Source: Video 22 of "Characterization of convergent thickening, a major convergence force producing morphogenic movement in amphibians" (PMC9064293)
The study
The authors use whole Xenopus laevis embryos, tissue explants and force measurements to study two movements of the involuting marginal zone, the ring of tissue around the vegetal endoderm: convergent thickening (CT) and convergent extension (CE). They ask how each relates to closure of the blastopore, the opening through which internal tissues move inside.

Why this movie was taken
It compares embryos with and without two treatments. Ventralized embryos (UV-irradiated on the vegetal side before first cleavage) lack the dorsal tissues that undergo CE. The morpholino (MO, 10 µM in the embryo) knocks down myosin heavy chain IIB, a motor protein used in the cell behaviour that drives CE. Four whole embryos are shown side by side in greyscale, with no fluorescent marker; dark areas are natural pigment. Left to right: normal uninjected; ventralized uninjected; normal plus MO; ventralized plus MO. Filming starts at about Stage 10.5 (about 2 h after gastrulation onset) and continues through neurulation. The frame interval is not given and there is no clock; many frames are duplicates. Scale bar 1 mm (apparently the white block at top right).

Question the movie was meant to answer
How does blastopore closure proceed in each of the four embryos, and does myosin IIB knockdown affect it differently in normal and ventralized embryos?

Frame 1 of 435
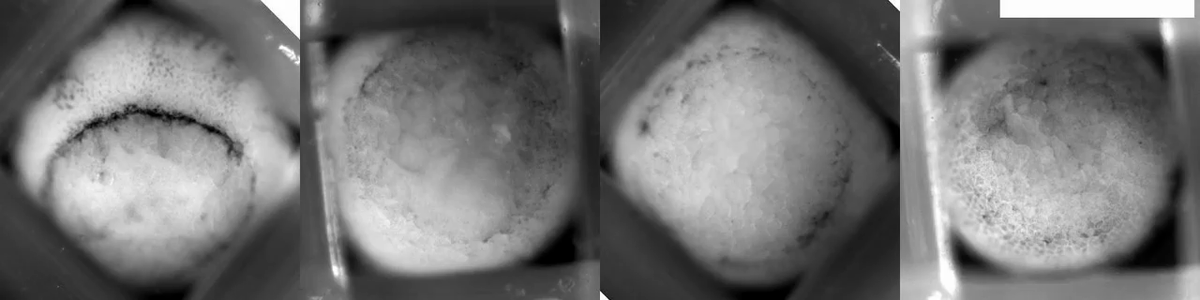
These four embryos are viewed from the vegetal side, where large yolky endoderm cells are ringed by the involuting marginal zone. In normal gastrulation, bottle cells constrict their apices at the boundary between the two and concentrate pigment there, marking the forming blastopore. The marginal zone then rolls inward over this lip while the ring narrows and the endoderm is enclosed. From other work, CT shortens the ring as its tissue thickens, all around the embryo, whereas CE narrows and lengthens dorsal tissue by mediolateral cell intercalation, which uses myosin IIB. Ventralized embryos should therefore show closure largely without CE, and the knockdown tests whether each mode of closure needs this motor.

At the start, all four blastopores are wide open. The normal embryo already has a strong dorsal lip, a continuous dark arc of constricted bottle cells fading laterally. The uninjected ventralized embryo has only a faint, scattered ring of pigment around its endoderm, consistent with a missing dorsal organizer. The normal morphant has broken pigment patches near its margin and no continuous lip, perhaps from delay or weaker constriction. In the ventralized morphant, large endoderm cells grade into small marginal cells, a few with dark apices that are probably early bottle cells.

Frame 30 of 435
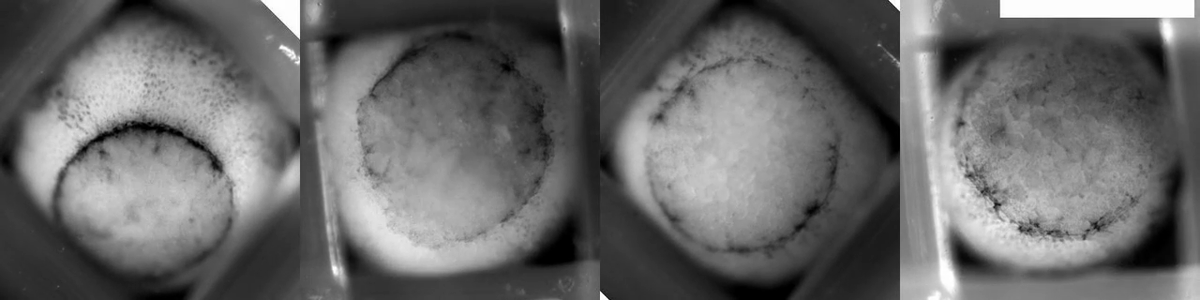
Bottle cells now encircle the endoderm in the normal embryo. Its dorsal lip advances over the yolky cells and its flanks draw together by about 15%, while a thinner pigmented lip completes the ventral side. Marginal zone is probably rolling inward here, with CT narrowing the ring and CE beginning dorsally, though surface views cannot separate their contributions.

The uninjected ventralized embryo sharpens its scattered pigment into a fairly even ring that narrows by a similar amount across, without a dominant dorsal lip. This fits early closure by CT around the whole circumference.

In the normal morphant, bottle-cell patches link into a nearly continuous ring, which supports the earlier idea of delay, and that ring narrows by about a tenth. Early shortening of the margin therefore survives the knockdown here, only a little behind the uninjected embryos. The ventralized morphant is less advanced: dark, constricted apices form clusters along one arc, with only faint pigment opposite. Myosin IIB knockdown therefore does not abolish apical constriction, perhaps because residual IIB or another myosin suffices. Both morphant blastopores remain wide, so it is too early to judge how knockdown affects closure.

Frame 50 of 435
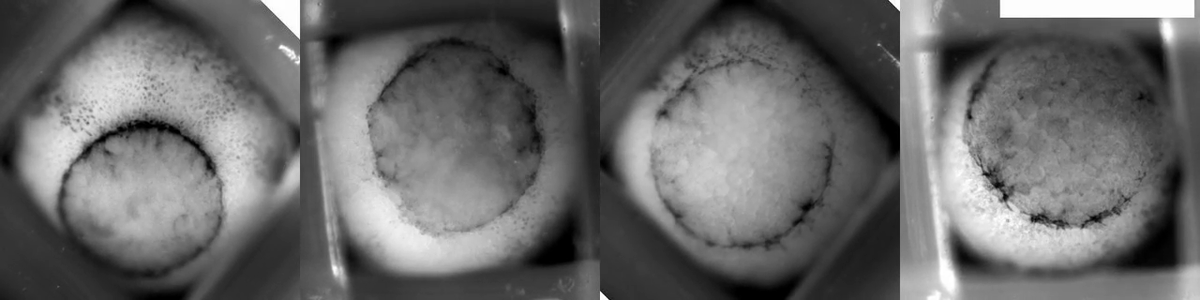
The uninjected blastopores are now shrinking visibly faster than the morphant ones. The normal and ventralized embryos each narrow their rings by roughly a tenth, and the ventralized embryo does so from all sides, with no dominant dorsal lip. That near-equal pace supports the idea that circumferential shortening, probably CT, can drive early closure without dorsal CE.

The normal morphant darkens its bottle-cell clusters, but its ring shrinks only slightly. In the ventralized morphant, constricting apices tighten into star-shaped clusters, and the pigmented arc spreads further around the margin. Pale cells between clusters appear drawn out, probably stretched by constricting neighbours. This arc creeps inward a little as more marginal zone comes into view, while the far side remains poorly defined.

Apical constriction thus continues in both morphants with little closure, so bottle cells alone seem insufficient to close the ring. Knockdown may be weakening CT or simply delaying it; one embryo per condition cannot yet distinguish these.

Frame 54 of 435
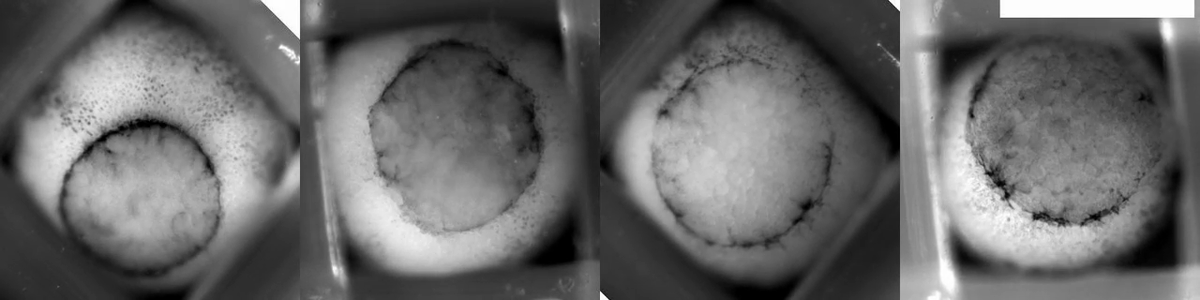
Blastopore closure advances too little over this short interval to separate the four embryos further. The normal embryo's ring may be marginally narrower across its flanks, as expected if the marginal zone keeps shortening around the endoderm, but the difference is close to the measurement limit. The ventralized uninjected ring holds nearly the same outline.

Both morphants keep their wide blastopores, and their bottle-cell clusters stay in place. In the ventralized morphant, the star-shaped groups of constricted apices and the pale, drawn-out cells bridging them keep almost the same spacing. The clusters are therefore neither merging nor pulling apart measurably, which fits slow contraction against the resistance of neighbouring tissue, though so brief a span cannot show whether tension is building. The lack of visible change neither strengthens nor weakens the earlier suggestion that knockdown slows closure.

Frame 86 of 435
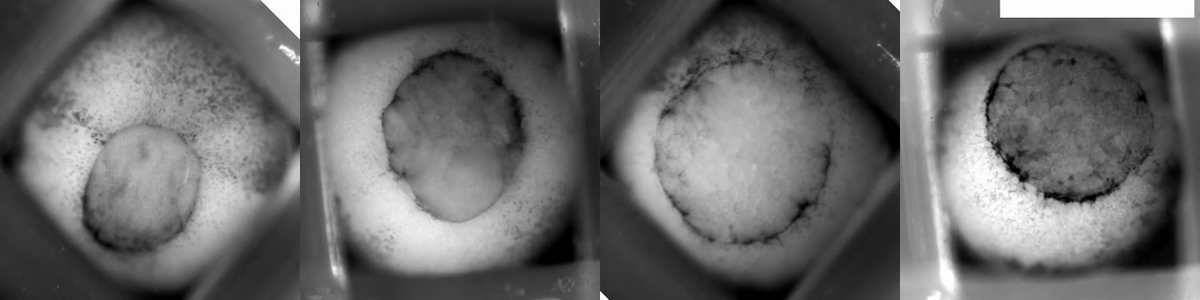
The normal embryo's dorsal lip rolls inward, carrying its bottle cells out of view: the pigment band disappears there first, while constricted apices persist ventrally. Its blastopore narrows by about a quarter across the flanks, more than dorsoventrally, becoming slightly elongated. That asymmetry fits dorsal CE adding to CT, though surface views cannot prove intercalation.

The uninjected ventralized embryo also closes steadily, into an oval. Its heaviest bottle-cell pigment stays at the surface, so its lip is probably involuting less there than the normal dorsal lip.

The two morphants now diverge. The ventralized morphant's star-shaped clusters join into a nearly complete ring, which narrows by roughly 15%, near the pace of its uninjected counterpart. The normal morphant's ring barely shrinks, and its bottle cells remain exposed. My earlier suggestion that knockdown weakens CT in both therefore looks too broad. CT probably tolerates the knockdown, while dorsal tissue that fails to converge may hold the ring open, although delay remains possible.

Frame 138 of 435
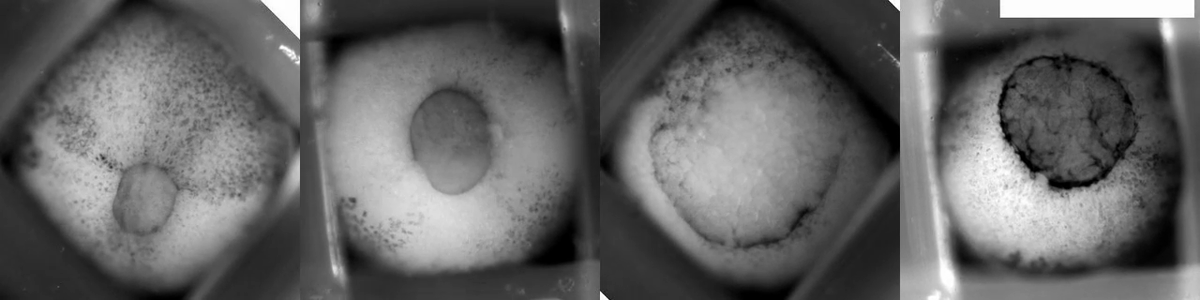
The normal and ventralized uninjected embryos close steadily and at similar rates, each blastopore losing roughly 40–50% of its diameter. In the normal embryo, the dorsal lip travels much further than the ventral one, so the opening ends up ventrally and pigmented dorsal cells spread behind it, as expected if dorsal CE adds to CT. The ventralized embryo closes more evenly from all sides. Its bottle cells now disappear beneath the lip, so my view that its lip involutes less held only temporarily.

The ventralized morphant narrows by only about 17% and falls well behind the uninjected counterpart whose pace it had matched: CT probably persists but is slowed. Its bottle cells stay exposed, and dark lines across the endoderm probably mark furrows between crowded yolky cells.

The normal morphant stops closing and, late in the interval, starts to reopen: bottle cells around much of its margin shift outward by roughly 5%. Its pigment also breaks up and fades on one side, presumably dorsal, and on the adjoining flanks. With dorsal tissue present, knockdown blocks closure more severely, so simple delay looks less likely. Dorsal tissue that cannot converge probably resists the ring's shortening.

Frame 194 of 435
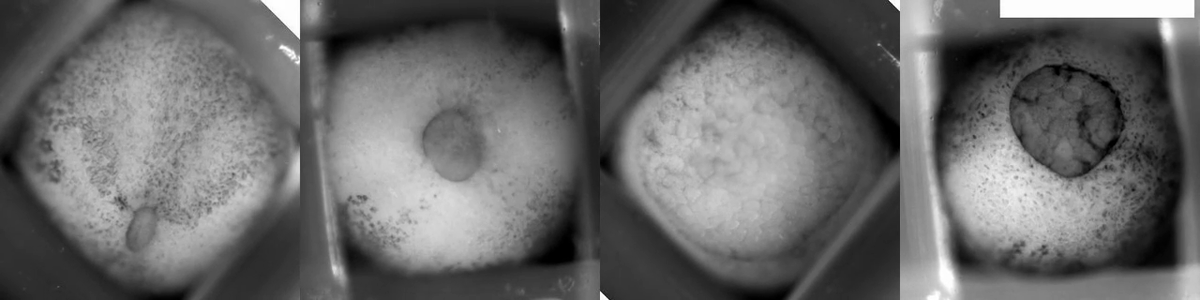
The normal embryo nearly encloses its endoderm. Its blastopore loses about half its width but only a third of its dorsoventral length, becoming a small ventral slit, while pigmented cells stream toward it from the dorsal side in lines converging on the midline. This fits dorsal CE acting along with CT. The ventralized embryo shrinks by roughly 25–30%, staying rounder and central, as expected of CT alone.

The ventralized morphant narrows by another 17% or so, now losing almost as much absolute diameter as its uninjected counterpart. Its bottle cells finally slip under the lip along one arc, leaving a smooth edge, but persist opposite. Involution there is therefore late rather than blocked, supporting slowed CT.

The normal morphant opens outright: its bottle-cell ring retreats outward and fades, and large, rounded endoderm cells occupy nearly the whole visible surface. My tentative "gape" is now clear. Lip tissue probably slides back toward the equator because unconverged dorsal tissue cannot hold the ring, though bottle-cell relaxation may contribute.

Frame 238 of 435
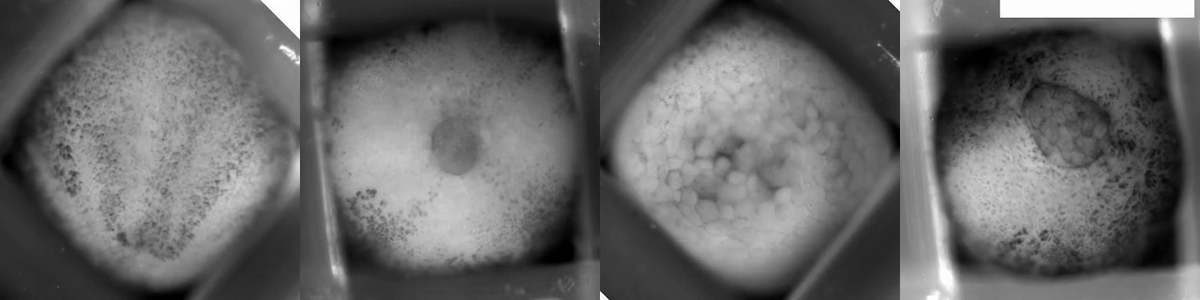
The normal embryo finishes blastopore closure: its ventral slit shrinks and the last endoderm disappears inside. Pigmented cells draw into two bands flanking a pale midline, consistent with continuing dorsal CE and probably an early neural plate. The uninjected ventralized blastopore narrows by only about 20%, so closure without strong CE continues but finishes later.

The ventralized morphant now closes faster than before. Its opening loses roughly a quarter of its average diameter and becomes an oblique oval, while the remaining bottle cells slip under the lip, leaving little dark edge. This further supports CT and involution being slowed, not blocked, by knockdown.

The normal morphant worsens. Its endoderm cells round up and separate from early in the interval, while the last visible arc of its lip is still retreating, and the gaps deepen into pits after that arc has gone. Outward pull from the retreating margin probably spreads this tissue, though weakened cell cohesion or early cell death could also loosen it.

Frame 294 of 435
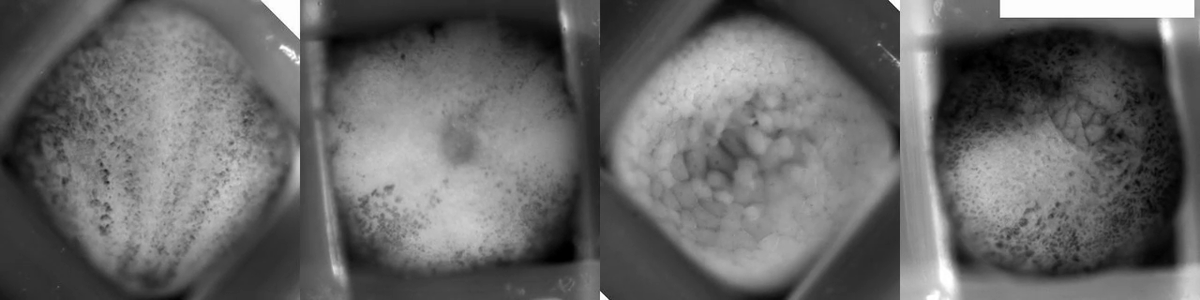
The normal embryo, its blastopore shut, now converges and extends its dorsal axis: the two pigmented bands swing from a V toward parallel and crowd the pale midline, while the closed blastopore shifts toward the embryo's edge. This fits neural plate narrowing and lengthening, probably over extending notochord, though some whole-embryo rotation could contribute.

The uninjected ventralized embryo shows no such axis, yet its blastopore shrinks by roughly another third. The ventralized morphant closes by a similar fraction, its opening narrowing into an oblique, pointed patch where the last large endoderm cells crowd together. Both are nearing closure, so knockdown appears to have delayed closure without CE rather than prevented it.

The normal morphant does not recover. Its central endoderm cells round up further and the pits between them widen into a cavity, while neighbouring endoderm drifts outward and some of it looks flatter. Continued outward pull could explain this, but lost adhesion or dying cells remain possible.

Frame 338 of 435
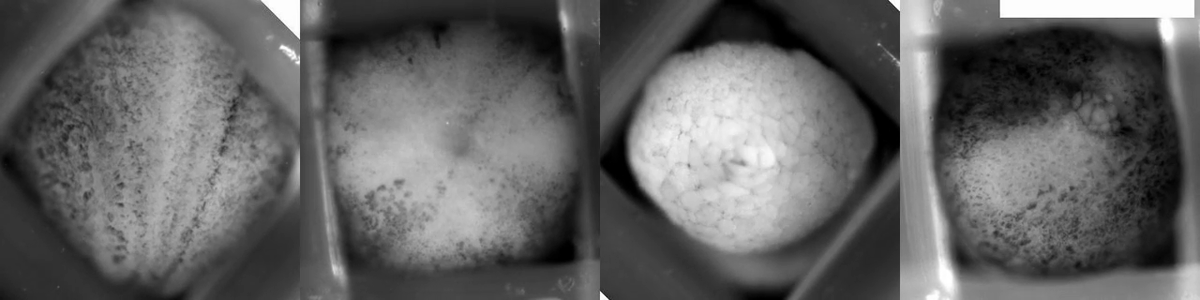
The endoderm of the normal morphant now bulges outward as a compact dome instead of entering the embryo. The spreading that had stretched it ends abruptly: from about frame 294–296 the exposed mass pulls away from the chamber corners within a few images, and its central cavity then mostly fills by the middle of the interval. The separated, rounded cells pack into a sheet with thin borders, which makes widespread loss of adhesion or cell death less likely. The exposed mass narrows by about 12–17% overall, with out-of-focus tissue appearing beneath its edge. So sudden an onset suggests a mechanical release, perhaps loss of internal fluid. The retreated marginal zone is probably also shortening below the endoderm's widest point, squeezing it out as in exogastrulation, though the margin itself is hidden.

The uninjected ventralized blastopore shrinks to a faint dimple, nearly closed without dorsal CE. The ventralized morphant encloses more endoderm, leaving a small cluster of rounded cells that begin to protrude, so its closure remains late but progressive.

In the normal embryo, dark lines beside the pale midline sharpen and converge toward the blastopore end, probably marking forming neural folds.

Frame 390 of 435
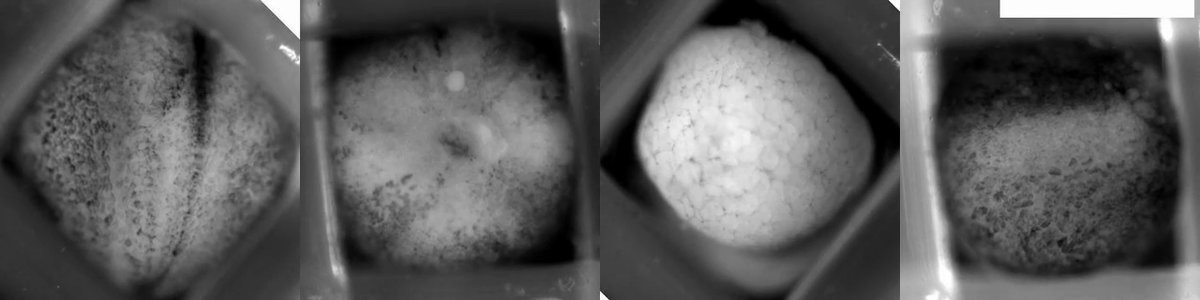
The normal embryo now folds its neural plate. The pigmented lines flanking the midline approach each other anteriorly, away from the closed blastopore, and the gap between them more than halves in the second half of the interval. One deepens into a dark furrow, probably a fold or groove where apices constrict. Continuing CE probably helps bring the folds together, although slight embryo rotation could add to the shift.

The uninjected ventralized embryo keeps its nearly closed dimple until about frame 374, then opens it within a few images into a dark pit, with a pale swelling beside it and a separate rounded body nearby. The surrounding surface then draws toward the pit about three times faster than before, as if the embryo were deflating. Normal Xenopus embryos release archenteron fluid through the blastopore after Stage 20 (PMC10182286), so this embryo has probably expelled fluid, perhaps with some cells, and its closure is not yet a stable seal.

The normal morphant's endoderm stays outside. Its last central gap closes and the dome elongates, which supports squeezing by a hidden margin.

In the ventralized morphant, the last exposed endoderm cells protrude as a plug rather than sinking in, with a small loose body, probably a shed cell, beside it. Embryo rotation carries the plug toward the edge of view, where about two large cells stay recognisable, so the blastopore has not visibly closed.

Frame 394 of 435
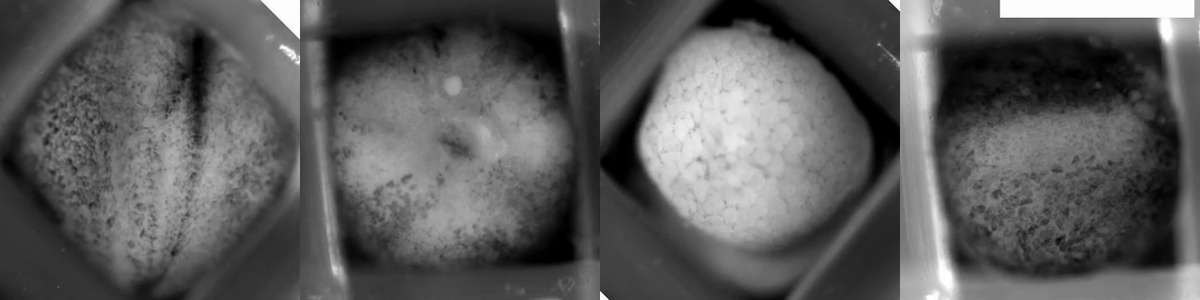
The exposed endoderm of the normal morphant keeps rearranging while the other three embryos change little. Its yolky cells draw toward one area of the dome: recognisable cell borders on opposite sides move inward, shortening the distance between them by roughly a tenth, mostly in the first half of the interval. The dome's outline hardly moves, and the cells there become a little dimmer. Central cells are therefore probably sinking or narrowing at the surface, perhaps as the recently closed cavity compacts, though a change in the dome's curvature could look similar. The cells still adhere as a sheet, and nothing suggests the endoderm is being internalized.

The normal embryo's dark furrow and converging pigment lines hold their positions, so neural folding makes no measurable advance. The uninjected ventralized embryo keeps its pit, while the pale swelling beside it fades slightly, suggesting the earlier expulsion is not continuing vigorously. The rounded body near it moves somewhat closer to the pit, so it is not anchored where it first appeared. The ventralized morphant's last large endoderm cells remain exposed near the edge of view, seen too obliquely to measure any further closure.

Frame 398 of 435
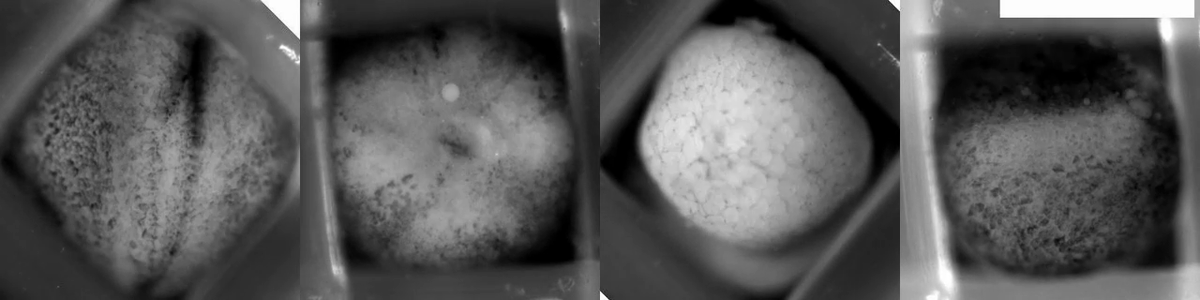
The system changes little over this short interval. In the uninjected ventralized embryo, the small rounded body beside the blastopore drifts steadily toward the dark pit, shortening the distance by roughly a tenth, while the pit and surrounding pigmented cells stay in place. That independent movement suggests the body lies loose over the surface, so it is probably an extruded cell or cell cluster rather than part of the epithelium. The pit neither widens nor seals, and the swelling beside it persists.

The normal morphant's endoderm remains an exposed, coherent sheet, and the inward shift of its cells no longer advances measurably. The normal embryo's furrow keeps its length and position, so any further approach of the neural folds is too small to read. In the ventralized morphant, individual pigmented cells hold their places, so the embryo's earlier apparent rotation has largely paused. Two large endoderm cells still sit exposed at its blastopore near the edge of view, so closure remains incomplete.

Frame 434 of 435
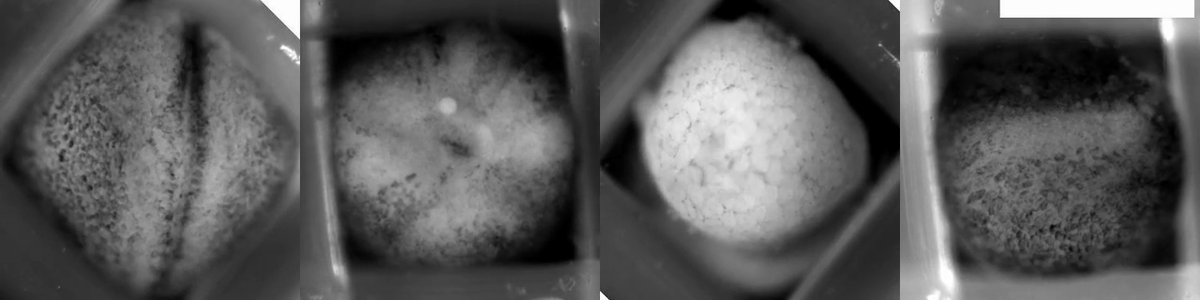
The neural folds of the normal embryo draw together further as neurulation continues. The separate pigmented lines beside the midline merge into one narrower furrow, which now runs almost unbroken toward the closed blastopore. Continuing CE probably helps narrow the plate, although fusion beneath the furrow cannot be seen.

The normal morphant's endoderm stays outside. Several borders between its yolky cells darken into short clefts, and midway through the interval a blurred bulge emerges from beneath one flank and persists. This is probably marginal or animal tissue pushed out below the dome, or shed cells; either way, the embryo is not recovering.

In the uninjected ventralized embryo, the loose body moves closer to the pit, pauses in mid-interval, then moves in again, while the pit neither seals nor widens. The ventralized morphant keeps a couple of large endoderm cells exposed at the edge of view, with small rounded bodies, probably shed cells, nearby. Its closure is thus nearly but not visibly complete.

Overall, knockdown slowed closure in the ventralized embryo but reversed it in the normal one. This suggests CT can close most of the blastopore without CE, while unconverged dorsal tissue hinders it, though there is only one embryo per condition.

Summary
Blastopore closure depends on the marginal zone shortening around the yolky endoderm while rolling inside. CT probably acts around the whole ring and CE mainly dorsally, though surface views show neither directly. No clock is given, so times are frame numbers.

In the normal embryo, bottle cells ring the endoderm by frame 30. The dorsal lip then advances furthest, and the blastopore closes ventrally by 238. The dorsal axis narrows and lengthens by 294, and the neural folds draw together through 390–434. The uninjected ventralized embryo closes more evenly, without a visible axis, reaching a dimple by 338.

The ventralized morphant starts late and narrows slowly, but its bottle cells go under the lip from about 194. A few endoderm cells remain exposed at 338, and about two protrude to the end. The normal morphant forms a nearly continuous bottle-cell ring that narrows by 15–20% up to about 86, then stalls. It begins gaping by 138, opens outright by 194, and after an abrupt change near 296 carries its endoderm outside as a dome.

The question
The movie answers partly. The order of closure is clear: normal first, ventralized later (238, 338), ventralized morphant slower but progressive (138, 238, 338), and normal morphant closing a little, then reversing (30, 138, 194, 238). Knockdown therefore had different effects in these two embryos, slowing closure without dorsal tissue and reversing it with dorsal tissue. This fits CT tolerating the knockdown while unconverged dorsal tissue resists closure, but that mechanism is inferred. In other work, ventralized marginal zones generate enough force by CT alone to close the blastopore (PMC5896886). In the same study's Video 23, dnWnt gives a similar contrast: the non-ventralized embryo's blastopore gapes, while the ventralized one narrows to a small plug.

The ventralized morphant has not visibly closed by the end, but uninjected ventralized embryos in Videos 1 and 23 can also keep a small plug, so this need not be a knockdown effect. With one embryo per condition and no control morpholino, variation between embryos and nonspecific effects remain possible, and without a clock true rates are unknown.

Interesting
First, bottle cells still constrict in both morphants; in the ventralized one they form star-shaped clusters that later link (50–86). Residual IIB or another myosin, perhaps IIA, may drive this, and the pale cells between clusters may be stretched. I am confident of the clusters but not the cause. Imaging membranes and both myosins, with laser cuts between clusters, would test it.

Second, the normal morphant's endoderm separates into rounded cells with pits (238–294), then abruptly pulls in near 296, repacks into a sheet and bulges outward (338). The margin may first stretch this tissue and later squeeze it from below, with a sudden release, perhaps of fluid, between. The repacking and its sudden onset are clear; the hidden squeeze and the fluid loss are guesses. Side-view imaging, a tracer in the internal cavities, cutting the margin, and adhesion and cell-death stains would test it.

Third, the ventralized embryo's nearly closed dimple opens within a few images (374–380) into a pit with a swelling and a loose body nearby, the surrounding surface draws in, and the pit remains at 434. Normal embryos release archenteron fluid through the blastopore after Stage 20 (PMC10182286), so this may be a similar discharge through a weak seal, perhaps carrying cells, but it is one event. Repeated embryos, a tracer injected into the archenteron and pressure measurements would test it.

